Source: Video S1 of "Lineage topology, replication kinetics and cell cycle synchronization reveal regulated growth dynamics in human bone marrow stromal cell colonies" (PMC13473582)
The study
The authors plate primary human bone marrow stromal cells (BMSCs) from healthy donors at very low density (10–20 cells per 35 mm dish), film well-isolated single cells and their descendants, and manually track every cell to rebuild each colony's lineage and division times.

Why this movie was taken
It shows one example colony, 20250328_16, chosen as representative of average behaviour in the dataset. Cells are unlabelled and untreated; imaging is phase contrast with a 20x objective, grey only, one panel. Experiments were imaged every 15–20 min; each second of video is 6 h. The clock (days:hours:minutes) runs from 00d:00h:00m to 10d:14h:15m. The printed scale bar reads 240 µm in the first frame and 65 µm in the last, so magnification may change; the last value looks doubtful. Other cells in the dish may enter view. Donor and passage of this colony are not given here, nor is the meaning of the clock turning yellow.

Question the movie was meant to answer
How do a single isolated BMSC and any descendants behave over days in culture?

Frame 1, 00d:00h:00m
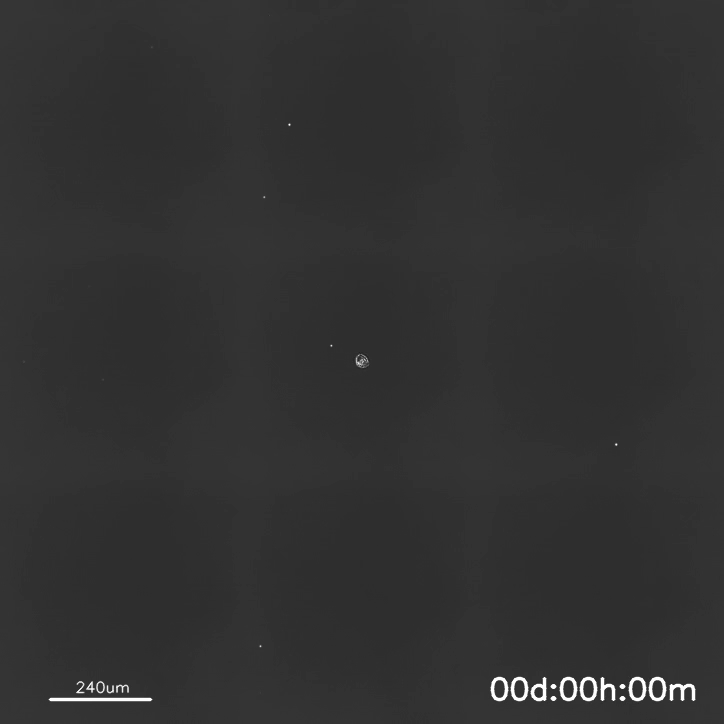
The founder is one human bone marrow stromal cell, an adherent, fibroblast-like cell from a population that includes the skeletal progenitors able to form bone, fat and marrow-supporting stroma. In other work, such a cell, once plated, binds adsorbed matrix proteins through integrins, assembles focal adhesions and actin stress fibres, spreads into a spindle or flattened shape, and crawls. With serum mitogens it can enter the cycle, rounding up at each mitosis, and its progeny form a colony. These populations are known to be heterogeneous: some founders proliferate briskly, while others divide slowly, stop, senesce or die. Seeding so sparsely removes contact and most paracrine help from neighbours, so any differences that arise among descendants can be traced through the lineage by division time and fate.

At the start, the founder is alone, with no other cell within roughly 800 µm in view. It is compact and nearly round, about 30 µm across, strongly refractile, with a granular interior and no clear lamellipodium or long process. Two states fit equally well: a cell just replated that has not yet spread, or a cell already on the dish that has rounded up for mitosis, when CDK1 loosens adhesions and stiffens the cortex. A dying cell is a weaker third choice. One still cannot decide; slow single-cell spreading, the appearance of two bodies, or blebbing would. The scattered tiny specks are far too small to be intact stromal cells and are probably debris.

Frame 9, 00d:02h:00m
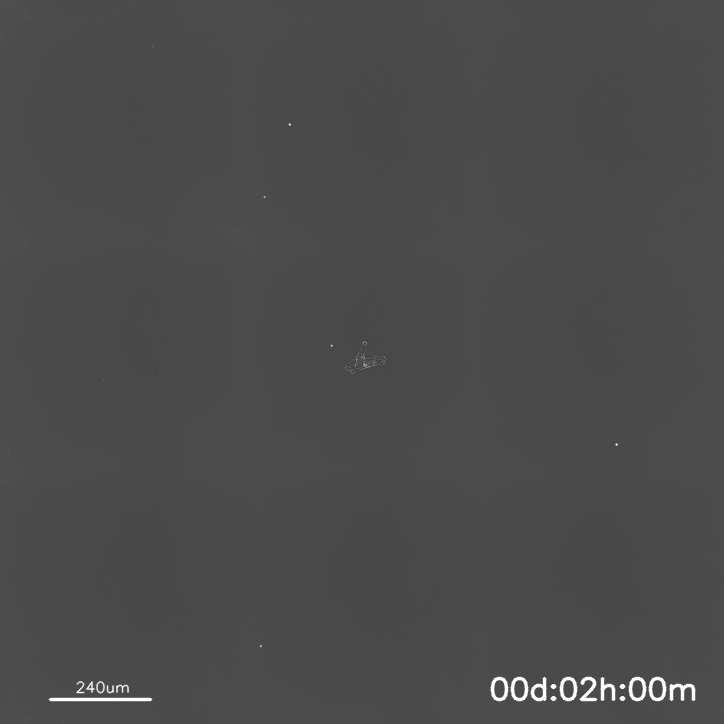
The founder is alive and re-spreads fast, so death is excluded, but whether this is one freshly plated cell or the two daughters of a division is still open. Blunt protrusions stand out on several sides within 30 min. By 2 h the span has roughly tripled to about 95 µm, and the body is a thin, three-cornered sheet with one process standing off a long, nearly straight edge. It has lost its refractile brightness because a flatter cell bends less light. Its granules lie unevenly, with a bright patch toward one long edge and a duller patch beside it. That could be a single nucleus region with cytoplasm, or two daughters still pressed together after cytokinesis; no clean boundary is visible yet. Re-spreading within half an hour suits mitotic exit, because cells leaving mitosis in other cultures pull back along retraction fibres that never left the dish.

Beneath this, Arp2/3-driven actin growth probably pushes the membrane out while integrins grip serum proteins adsorbed to the dish. The corners are likely adhesion sites, and the straight to concave edges between them suggest actomyosin cables pulling inward; in other fibroblast-like cells that tension matures focal adhesions. The mass has hardly moved, so it spreads without clear front-rear polarity or migration yet.

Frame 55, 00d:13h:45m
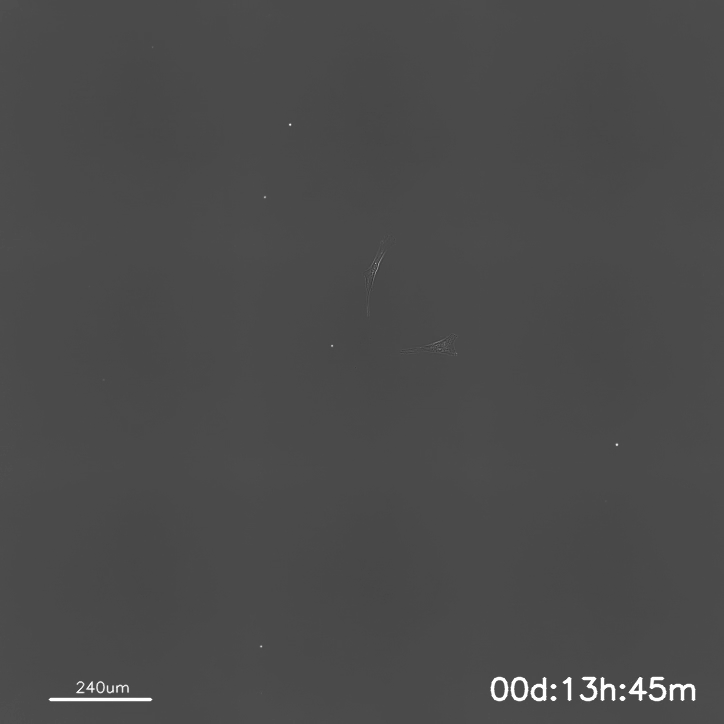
There are now two separate cells, and both have become polarised migrators. At 4 h the spread mass was broad, spanning about 150 µm with several thin processes. By about 5 h two granular bodies could be told apart inside it, at 6 h 30 min they were joined only along a narrow contact, and by 7 h they had parted.

No cell rounds up or turns refractile at any half-hour step between 1 h and 7 h, so the division almost certainly did not happen in that window. The compact, refractile body at 0 h was more probably the founder in mitosis, and its daughters then spread side by side for about 6.5 h before traction pulled them apart. In another study, most BMSCs first divided about a day after plating [PMC6447157], which also argues against a division within hours of seeding if the clock started at plating. Human fibroblasts normally finish abscission within about 2–3 h of mitosis [PMC5823655], so the later hours were probably adhesion between sisters instead of an unsevered bridge. A touching pair at the start is less likely but not excluded.

The cells crawl off nearly at right angles, roughly 15–20 µm/h, and their bodies are now about 240 µm apart. One is a slender spindle about 180 µm long; the other has a broad, fan-like front. Their tails point back to where they parted, as expected if Rac-driven protrusion leads and Rho-driven contraction slowly frees the rear. Contact repulsion may have set their directions.

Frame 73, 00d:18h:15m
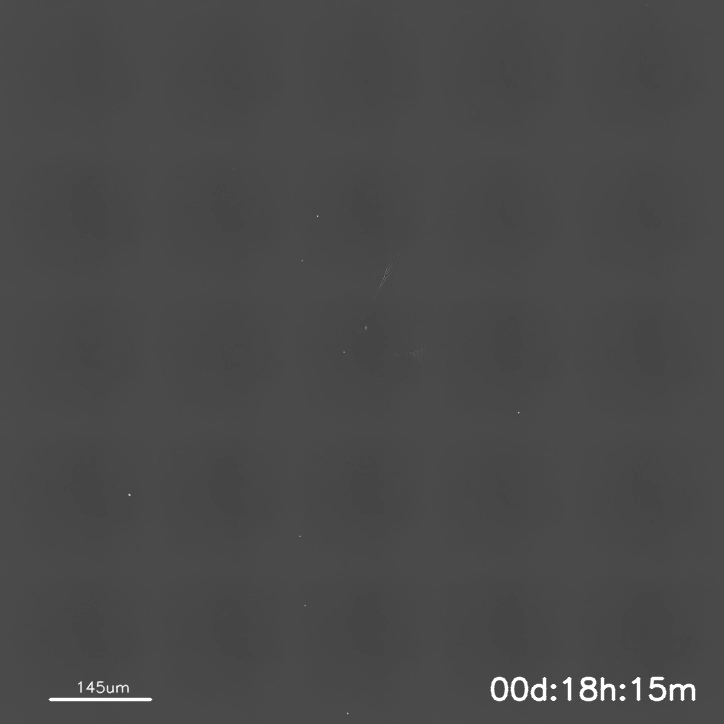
The spindle-shaped cell has torn free of its own stuck tail and crawled on. Until about 15 h its body moved forward while the tail tip stayed pinned, stretching the rear into a long curved strand. By 16 h 15 min the strand had parted: the cell's rear had drawn forward, and a fragment about 30 µm long remained where the tip had been held. Myosin II contraction probably pulled harder than the strand could bear before the rear integrin adhesions were disassembled; in other fibroblasts, calpain and adhesion turnover aid that release. The fragment stays put and seems to shrink, so it is probably cytoplasm without a nucleus, not a daughter, and the count remains two.

The spindle cell's body gained roughly 110 µm (about 25 µm/h). Its fan-fronted partner widened its front, then drew back with little net advance. Neither has shrunk: the view widened about 1.6-fold, so the new scale label looks wrong and I keep the earlier calibration.

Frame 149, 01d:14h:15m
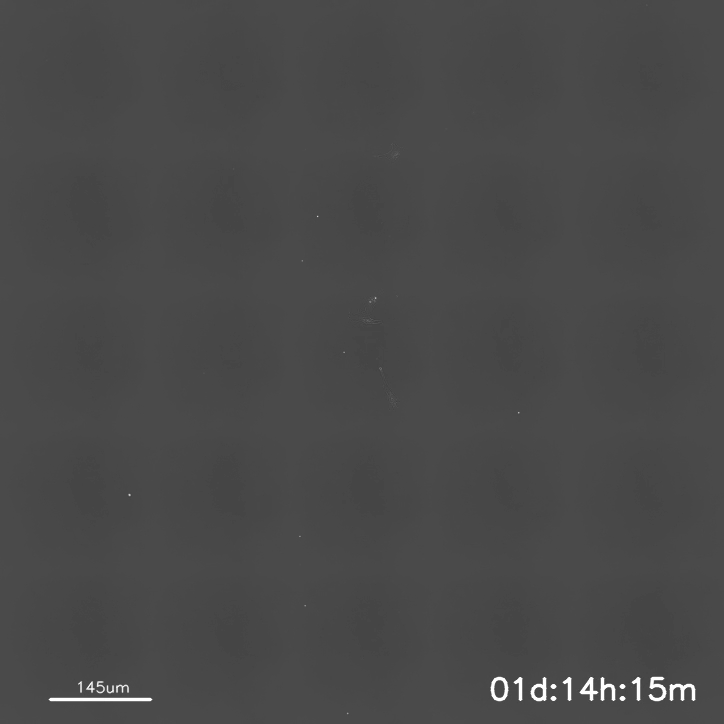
Both cells divide in this interval, 2.5 h apart, so the clone reaches four cells. The spindle cell first shed another piece of tail at about 20 h 30 min. At 1d 01h 45m it is round and refractile, half an hour later an irregular bright body, and by 04h 15m two spread daughters are pulling apart on a thin strand that has snapped by 04h 45m. The fan-fronted cell reversed and stretched back toward where the pair had parted; at 04h 15m it is a bright, two-lobed doublet, as expected in cytokinesis, when cortical tension rounds the cell and an actomyosin ring pinches it. Its daughters respread as one long body and separate over several hours. By the end four bodies are visible: an outlying one, one that has crawled back among its cousins, and the second pair.

These mitoses fall about 26 and 28 h after the round stage at 0 h, a full cell cycle if that was the founder's mitosis. Near-synchrony between sisters probably reflects inherited mitogen signalling and cyclin/CDK-inhibitor levels.

The shed tail pieces do not simply decay. The first lay still until a process of the fan-fronted cell reached it near 1d 02h, and the second until another cell touched it near 1d 07h; each then moved along with that cell. The pieces are therefore gripped or engulfed, passing material between relatives. In other work, mesenchymal stromal cells leave membrane bodies on their retraction fibres that leukaemic cells can take up [PMC9926842]; whether these remnants are taken inside is a guess.

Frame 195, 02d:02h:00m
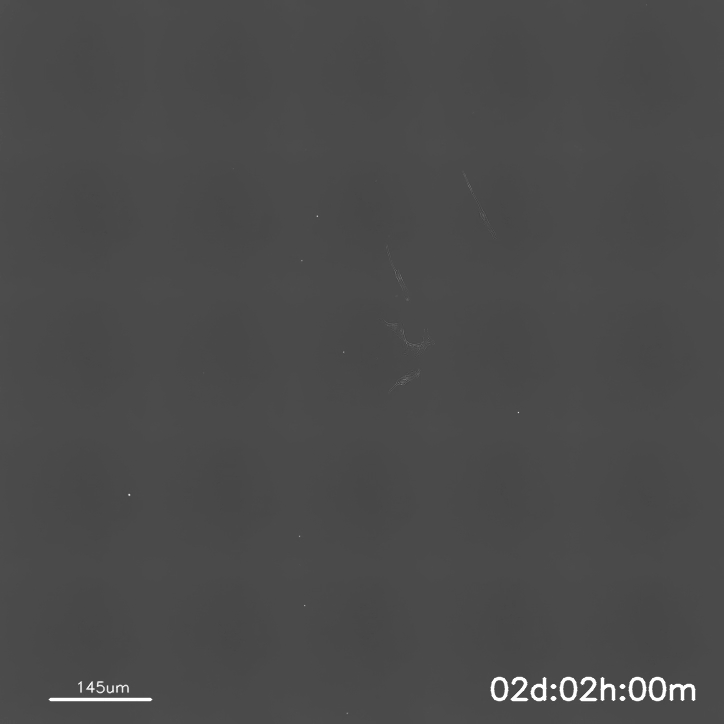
The four cells divide again, so the clone probably holds eight cells by the end, although overlap lets only about five to seven bodies be told apart. The outlying cell is a bright, two-lobed doublet at 1d 15h 45m, exactly 14 h after its own birth; it respreads by 16h 15m and its daughters are apart by 18h. In the central pair, one cell is compact and strongly refractile at 16h 15m, a probable mitosis caught just after rounding, and a second bright, rounded body sits in the same strand at 19h 45m. The lower cell is an unmistakable doublet at 21h 30m. Four cousins have therefore probably divided within about 6 h, only 12–17 h after they were born, against 26–28 h for their mothers. Another study gives dividing BMSCs a mean lifetime of 20 h with a standard deviation of 6.5 h [PMC6447157], so these cycles are at the fast end. A long first cycle may reflect recovery from plating; a shortened G1 afterwards is the likeliest way to save ten hours.

Both outlying daughters crawl back toward the others, at roughly 40–60 µm/h by the earlier calibration, and become slender, front-to-rear stretched spindles. The lower pair respreads as one stout body, and the central cells lie end to end around a concave edge, probably one held by actomyosin tension between adhesions. Sisters thus stay pressed together for hours after mitosis, which hides the true count.

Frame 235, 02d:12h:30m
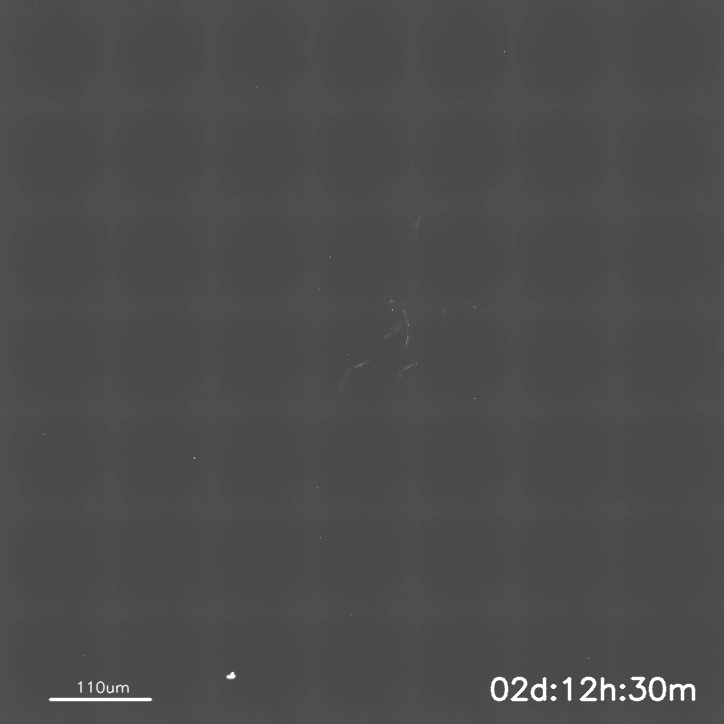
The colony goes through another round of division, and at least ten or eleven bodies can now be told apart where sixteen are expected once the round is complete. The outlying spindle shortens at 2d 05h 45m, is round and refractile at 06h 15m, and by 07h 15m has given way to two bodies. Its mother divided at 1d 15h 45m, so this cycle lasted about 14.5 h. A body at the lower left is bright at about 06h 45m; a lower cell is a compact doublet at 09h 30m, a cell on the right is round at 10h, and one in the upper cluster is brightly refractile at 11h 30m. Each is soon replaced by flatter, elongated cells. This fits mitotic rounding, when CDK1 loosens adhesions and stiffens the cortex, then respreading, although contraction alone could mimic the weaker cases.

These divisions follow those of 1d 16h–21h by about 13–15 h, so the clone keeps its fast cycle, and relatives still divide within about 6 h of one another. A daughter of the outlying cell also loses its long tail by 09h, leaving two bright beads where the strand had been, just as its ancestor did on the first day.

The new cells fan outward as spindles, probably aided by contact repulsion. They look smaller partly because the view widened about 1.4-fold.

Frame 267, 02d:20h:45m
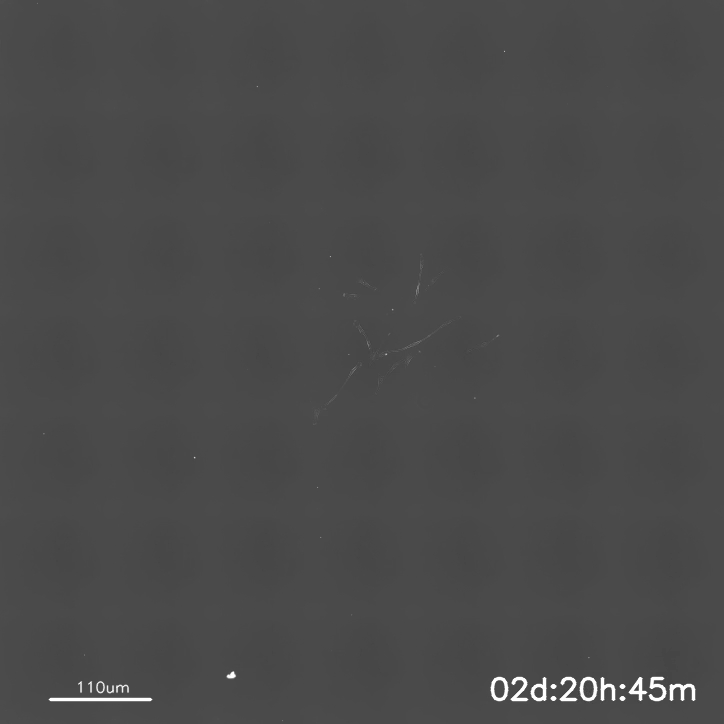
Two cells in the upper cluster enter mitosis almost in step. Both areas held thin, spread cells at 17h 15m. At 18h 15m two compact, brightly refractile bodies stand there, one nearly round and the other a two-lobed doublet in cytokinesis. The doublet has flattened half an hour later and the round cell by 19h 45m, so the strongly refractile phase lasts an hour or less. This probably reflects CDK1-driven rounding, then integrin re-adhesion as CDK1 activity falls. Each leaves two short bodies close together, plausibly its daughters.

The doublet can be followed back, with some risk of a swap, to one daughter of the outlying cell that divided at 2d 06h, giving a cycle of about 12 h. The colony is therefore starting its next round instead of finishing the last one, and the fastest cells open it.

The lower cells lengthen and now meet tip to tip, so contact does not always drive them apart. I count about a dozen bodies, with overlaps uncertain.

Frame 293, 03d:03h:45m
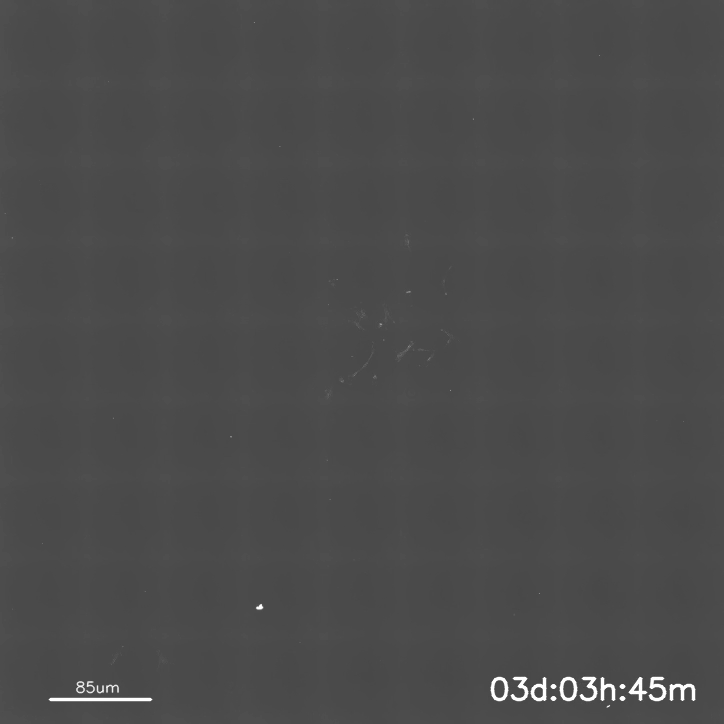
The colony is passing through a burst of mitoses. Compact, refractile bodies appear in succession at new places: one among the lower cells at 2d 21h 30m and up to three by 22h, two on the upper left at 23h 30m, another more centrally at 3d 00h, two at 00h 30m, one of them two-lobed, and an elongated bright one at 01h beside a round cell that persists from the half hour before. All have flattened by 02h, so each visible rounding lasts about an hour or less.

That makes seven to nine probable mitoses here, ten or so with the pair at 18h 15m, among the twelve to sixteen cells present. Most of the clone therefore divided within 7 h, about 12–16 h after the previous round. Such fast cycles probably rest on a short G1 under sustained mitogen signalling, and the clustering on cell-cycle timing inherited through two or three divisions.

The long lower strand has parted. Its far end crawls outward, rounds partly and spreads again, so it is a separate cell and not shed tail. I count about 20–25 bodies, with sisters still overlapping. The view widened about 1.3-fold, revealing distant faint shapes, possibly unrelated cells.

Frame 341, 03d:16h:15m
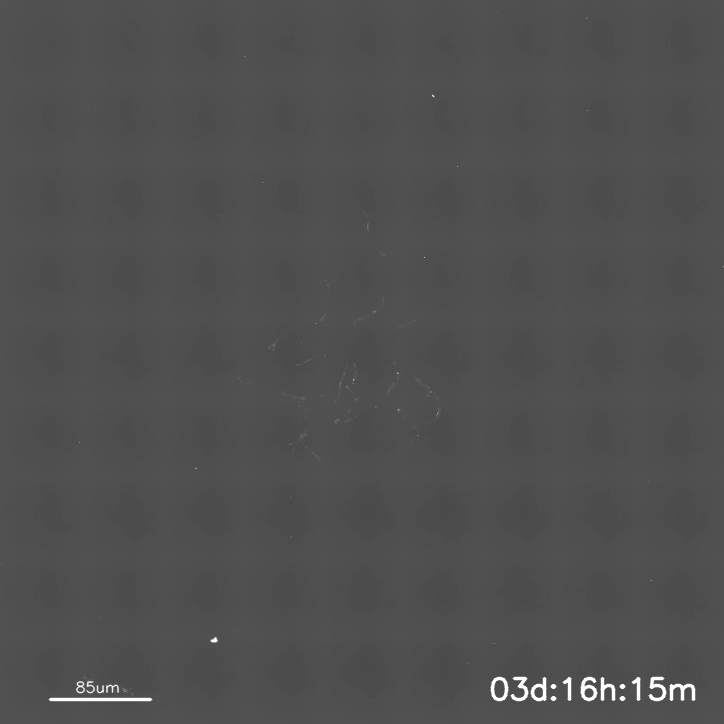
The colony spends most of this interval between divisions, with its many new daughters stretching into spindles and crawling outward. I count roughly 25–30 profiles, close to the thirty-two expected after five rounds starting with the founder's own, though shed tails and overlaps blur the count.

Rounding is now occasional: one cell at the edge is compact and refractile near 08h, a few more central ones follow by 12h 30m, and by 15h two or three stand out again. Those seen early have each given way to flatter cells within about two hours. These are probable late mitoses of the fifth round followed by the first of the sixth, with daughters unresolved.

The colony's span grows about 1.5-fold, to roughly 1.3 by 1.6 mm. Integrin-based crawling with contact repulsion probably opens the gaps, yet some cells stay aligned end to end, forming a long arc at the margin by 12–14h. The colony's sideways jump at 15h is shared by the debris and comes with a brief dimming, so it reflects dish movement, perhaps a medium change, and not migration.

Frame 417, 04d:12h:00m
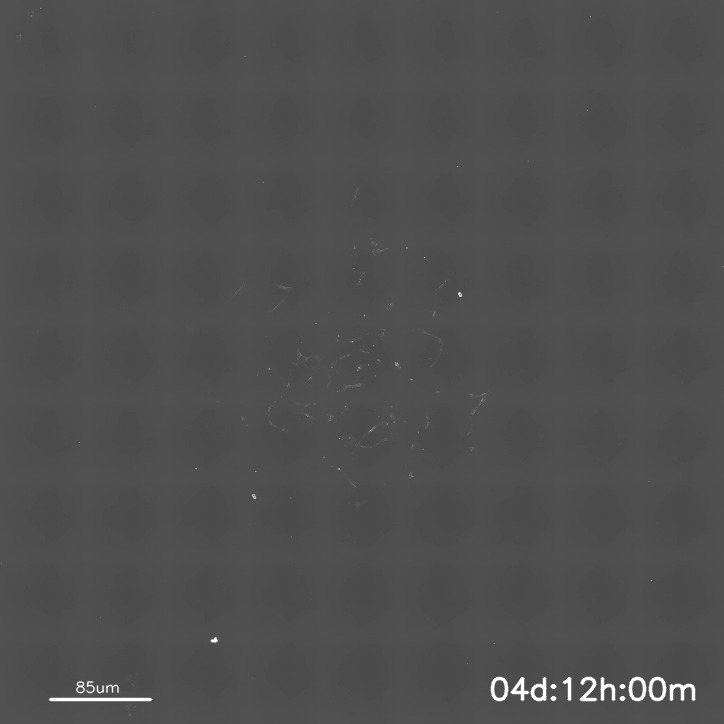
The colony keeps proliferating, and its bursts of division are loosening but have not vanished. Several cells in turn are compact and refractile from about 3d 16h to 19h, including a doublet. Then few stand out for about ten hours, with one doublet in the upper group at 4d 02h and none at 03h. From 06h 45m to the end there are up to four at a time in changing places, both at the centre and at the margin. By 12h two doublets mark the margin, one where a spindle lay at 08h 45m, so it is probably in cytokinesis. The two active spells lie about 17–20 h apart, longer than the 12–16 h between earlier rounds. Small differences in G1 length probably add up over generations, so cousins drift apart and each round takes longer to complete.

I count roughly 50 profiles, plausibly a sixth round under way, though overlaps and tails blur this. Division at both centre and edge argues against contact inhibition so far. The colony spans about 1.9 by 2 mm, so daughters still disperse, but central cells increasingly trail end to end in arcs, keeping contacts. No clear death is visible.

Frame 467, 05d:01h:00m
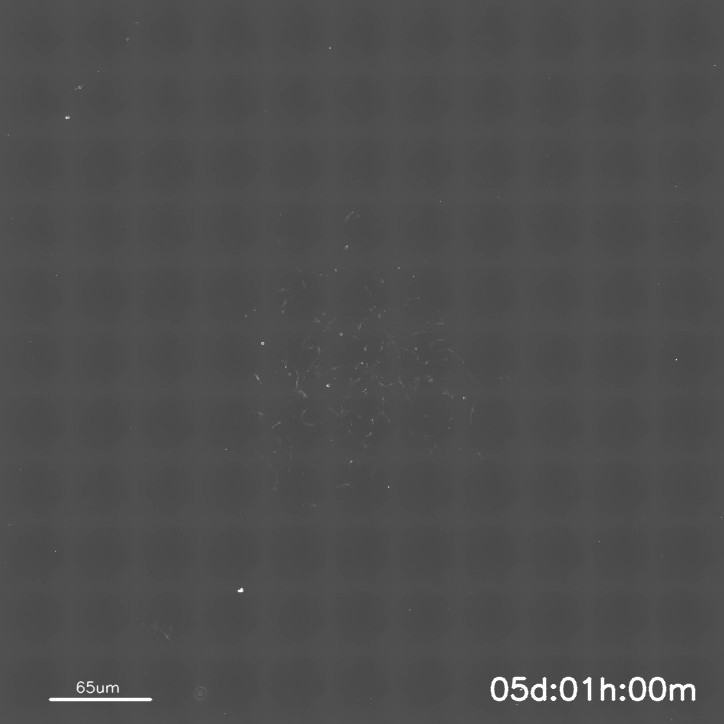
The colony keeps growing exponentially, and cell division eases and then picks up again. The two marginal doublets seen at 4d 12h have flattened by 14h. Where the lower one stood, thin, elongated cells appear, which supports my cytokinesis reading. Few cells are strongly refractile from 16h to 20h, then several round up at 22h 45m in the interior and near the lower margin. Those near the lower margin have largely flattened by 5d 01h, while other compact cells stand out elsewhere. This partial wave suggests that cousins still keep some inherited timing.

I count very roughly 80–90 profiles, plausible for a seventh round under way, with overlaps uncertain. Allowing for a view about 1.2-fold wider, the colony's span grows only slightly, to about 2.1 by 2.3 mm, so new cells mostly fill gaps inside it. Continued interior rounding argues against contact inhibition. The spindle-like and rounded cells far outside the colony are probably unrelated neighbours.

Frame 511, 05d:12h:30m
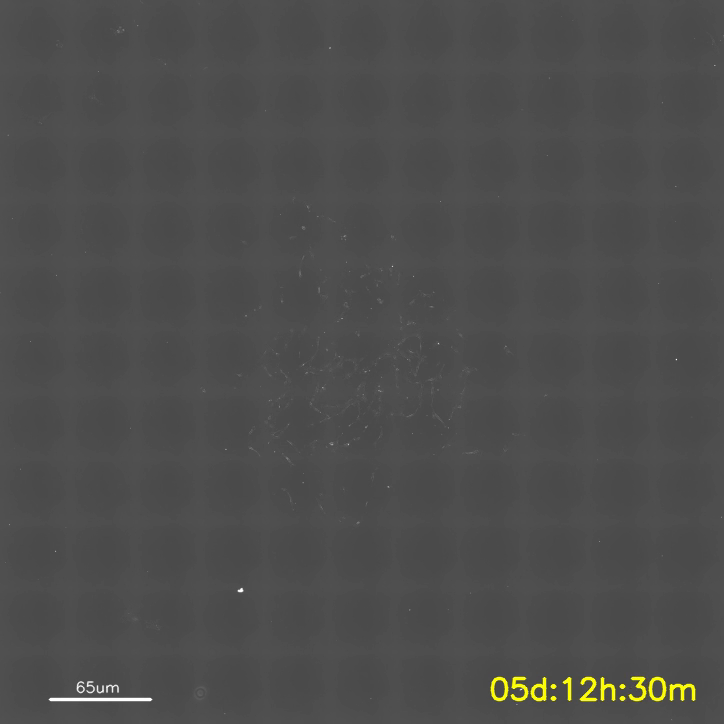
The colony keeps proliferating while its margin loosens outward, with cells dividing a few at a time. The rounded cells at the left margin and in the left interior at 1h have flattened by 2h 30m. Different cells then take their turn: several at 4h 30m, one near the lower edge and another interior at 6h 45m, and two more at 10h 45m. Few are strongly refractile at 12h 30m. If mitotic rounding lasts about an hour in a cycle of roughly 20 h, only about 5% of cells should be round at once, so this trickle fits continued, mostly unsynchronised cycling; no strong second wave supports clonal timing.

The colony's span grows roughly 10–15%, and spindles reach beyond the former upper and right margins. Inside, cells trail end to end in arcs and loops around bare patches, probably balancing brief adhesion against contact repulsion, so density remains far from confluent. I count very roughly 110–120 profiles. The outlying group beyond the upper-left margin also changes: its rounded cell flattens, and several faint profiles appear, so that neighbour is probably dividing too.

